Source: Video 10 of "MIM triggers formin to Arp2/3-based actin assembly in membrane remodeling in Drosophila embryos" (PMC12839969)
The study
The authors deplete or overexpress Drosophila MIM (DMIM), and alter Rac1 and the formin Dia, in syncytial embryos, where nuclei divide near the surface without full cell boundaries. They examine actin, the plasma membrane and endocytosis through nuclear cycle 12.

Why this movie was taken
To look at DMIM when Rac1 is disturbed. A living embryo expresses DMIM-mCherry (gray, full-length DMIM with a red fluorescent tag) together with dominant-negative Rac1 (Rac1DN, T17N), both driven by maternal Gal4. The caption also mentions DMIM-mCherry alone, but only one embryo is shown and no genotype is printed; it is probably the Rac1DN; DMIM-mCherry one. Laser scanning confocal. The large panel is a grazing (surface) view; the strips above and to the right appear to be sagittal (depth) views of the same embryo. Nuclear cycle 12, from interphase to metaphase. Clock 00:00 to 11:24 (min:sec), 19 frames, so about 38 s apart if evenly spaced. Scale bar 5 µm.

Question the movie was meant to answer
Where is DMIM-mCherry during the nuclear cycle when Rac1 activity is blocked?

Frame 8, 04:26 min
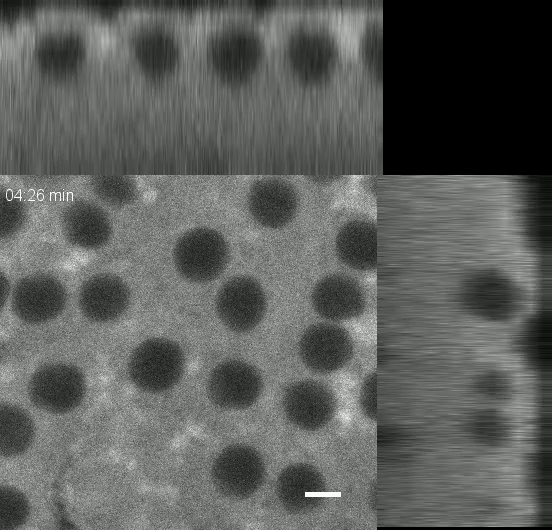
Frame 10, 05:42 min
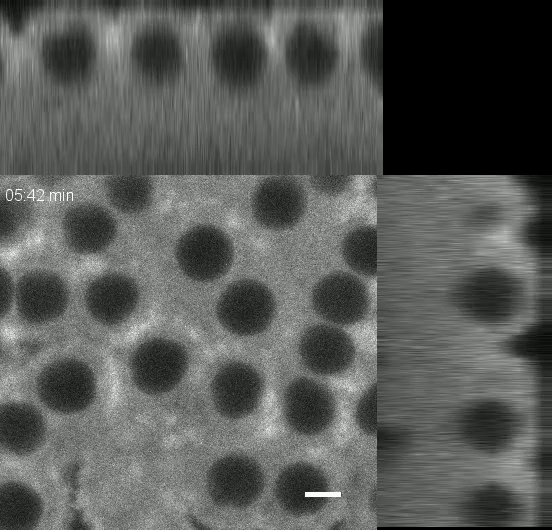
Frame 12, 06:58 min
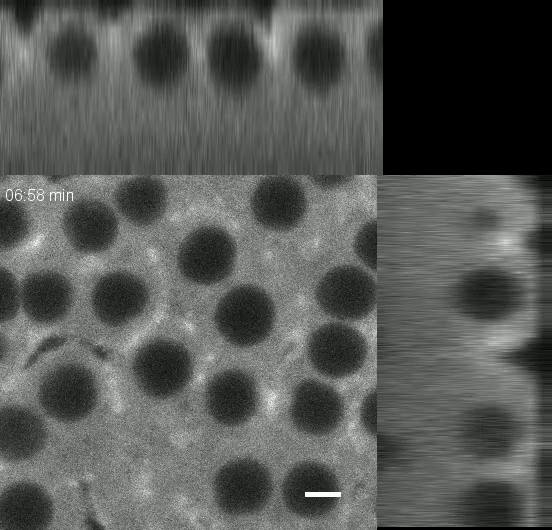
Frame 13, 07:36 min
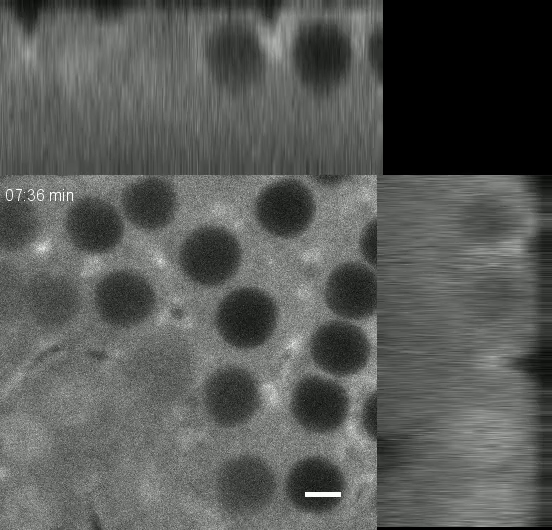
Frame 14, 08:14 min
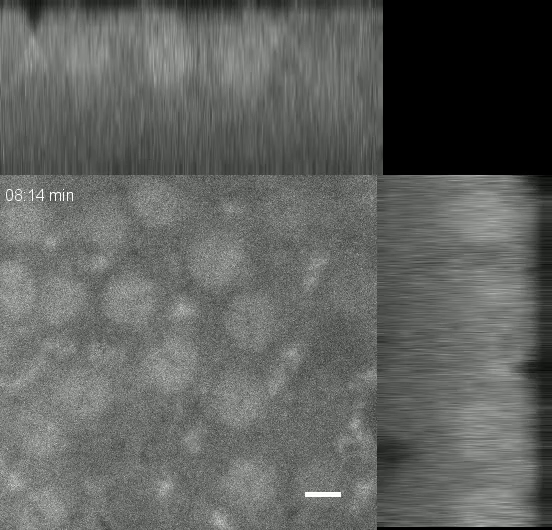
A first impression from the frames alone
Clefts bound a surface area with no visible nucleus and later no clear spindle. Seen: irregular DMIM-free clefts lengthen from 04:26 to 05:42 and persist in part to 06:58, around an area roughly a nuclear spacing wide that holds only DMIM clusters. No nucleus appears there in interphase, and no clear spindle appears there at 09:30. Known: free centrosomes can organise actin caps and furrows after a nucleus has sunk inward. Inference: the area may be a domain organised by orphan centrosomes, or a scar of nuclear loss in the previous cycle. If so, cortical folding here would not need a nucleus. A simple wrinkle of a weak cortex is the main alternative.

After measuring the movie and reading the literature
A surface patch missing its nuclei
In the one available movie of a fly embryo with Rac1 blocked, a surface patch about 23 µm across shows no nucleus from interphase into mitosis and has shallow grooves on two flanks, most likely where nuclei were lost earlier, a known kind of defect whose cause could not be tested here.

The cause of this patch cannot be tested here: there is no DNA or centrosome marker, no earlier cycle, no second Rac1DN movie, and the depth strips miss its middle.

What is seen is clear. In the one Rac1DN; DMIM-mCherry movie, the largest nucleus-free circle stays at lower left in 9 of 9 frames from 01:54 to 06:58, radius about 11.7 µm where nuclei sit about 8.5 µm apart. Two or three nuclei would fit. Nucleus-sized discs inside are as bright as cytoplasm, while nuclei fall below half of that. In mitosis the patch is dimmer than its surroundings and holds no normal spindle. In three comparison movies measured in one frame each, the largest gap was 7.8 to 9.1 µm, though that detection took some clefts for nuclei.

The clefts are real but do not enclose the patch. One on the left lasts from 03:10 to 07:36; one on the right appears only at 05:04 and 05:42. Per non-nuclear area, clefts are about 3.4 times denser in and around the patch than elsewhere, which speaks for some link. That excess is mostly one persistent cleft, and at 06:58 the densities are almost equal because clefts also open between areas that have nuclei. The published stills of this genotype likewise show clefts among nuclei.

The orphan-centrosome idea stays possible and untested. A small DMIM body in the patch moves with the cortex and fades at spindle time, but it cannot be told from ordinary clusters. A deep dark body beside the patch stays dark through mitosis and is probably yolk (inference).

The simplest reading is nuclei lost or never placed there before filming, with ordinary grooves on the flanks. In the review file the authors report more nuclear fallout in MIM mutants and call it common when actin remodelling fails, but give no count for Rac1DN. Against it, small fixed Rac1DN fields show no obvious empty patch. The passages read in the paper do not mention the patch.

The nearest published result is in heat-stressed embryos, where expelled nuclei leave gaps and 'empty actin caps' occur without nuclei, as in Apc2 and beta-catenin mutants. Btsz-depleted embryos also lose nuclei and show gaps. What remains new is one instance in one genotype: a reason to count empty patches in Rac1DN and control embryos with DNA and centrosome markers, not a new rule.

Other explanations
1. Nucleus-free cap organised by orphan centrosomes (about 15%). For: partial arc of clefts and DMIM clusters in frames 8-9; central DMIM body in frames 11-18; higher cleft density at the patch. Against: arc incomplete and cut by the frame; similar DMIM clusters lie in nucleated areas; no centrosome marker, so untested. 2. A nucleus just below the bottom edge makes the lower arc (about 10%). For: the arc, by eye, centres near or below that edge. Against: it cannot explain the empty upper part. 3. Nuclei present but deep (about 10%). For: YZ is matched to x28-35 and XZ to y386-402, so the middle is not sectioned. Against: visible nuclei share one depth (52-56 px in XZ) and the patch shows no dark haze. The dark deep body in YZ lies left of the patch and stays dark after envelope breakdown; probably yolk (inference). 4. Random wrinkles that happen to lie there: for, clefts occur elsewhere and equal the patch in density in frame 12; against, the pooled excess, which rests mainly on one cleft. 5. Display or focus artefact: unlikely, as DMIM in the patch is at or above the panel median in interphase.

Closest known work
PMC13197460 (opened) is nearest: expelled nuclei leave blastoderm holes and gaps between actin caps, and 'empty actin caps' without nuclei occur at 29 °C, as in Apc2 and beta-catenin mutants it cites. Same: cortical domes or gaps without nuclei. Differs: heat, fixed actin and DNA staining, no Rac1DN or DMIM. PMC10153138 (opened): Btsz-RNAi, spindle collisions, nuclear fallout, gaps filled by myosin network; differs in gene, and the gap figure is at cellularization. PMC3154958 (opened): free centrosomes have several origins and damaged nuclei sink; no cortical folds in the passages read. PMC12839969 is the source (opened). Left as new: one instance of a nucleus-free patch in a Rac1DN; DMIM-mCherry embryo, with clefts and DMIM clusters.

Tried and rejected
First control comparisons used wrong scales or counted clefts as nuclei (that run also put false points in the main gap in frame 10, lowering its radius to 8.7 µm). Replaced by a check, which corrects scale but still has some false points on clefts, so spacing ratios from it are not relied on. The earlier view that clefts have no link to the patch was weakened by the density count in a check. Deep dark YZ body as fallen nucleus: not supported. Central DMIM body as a small spindle or as a centrosome: width and profile (SD 1.5-2.0 by 1.0-1.4 µm) do not separate it from ordinary clusters or from spindles; the tracker followed bright peaks and is unreliable in frame 19. Scale-bar fragments were left out of the cleft counts in a check. Strip depth scale was not calibrated.

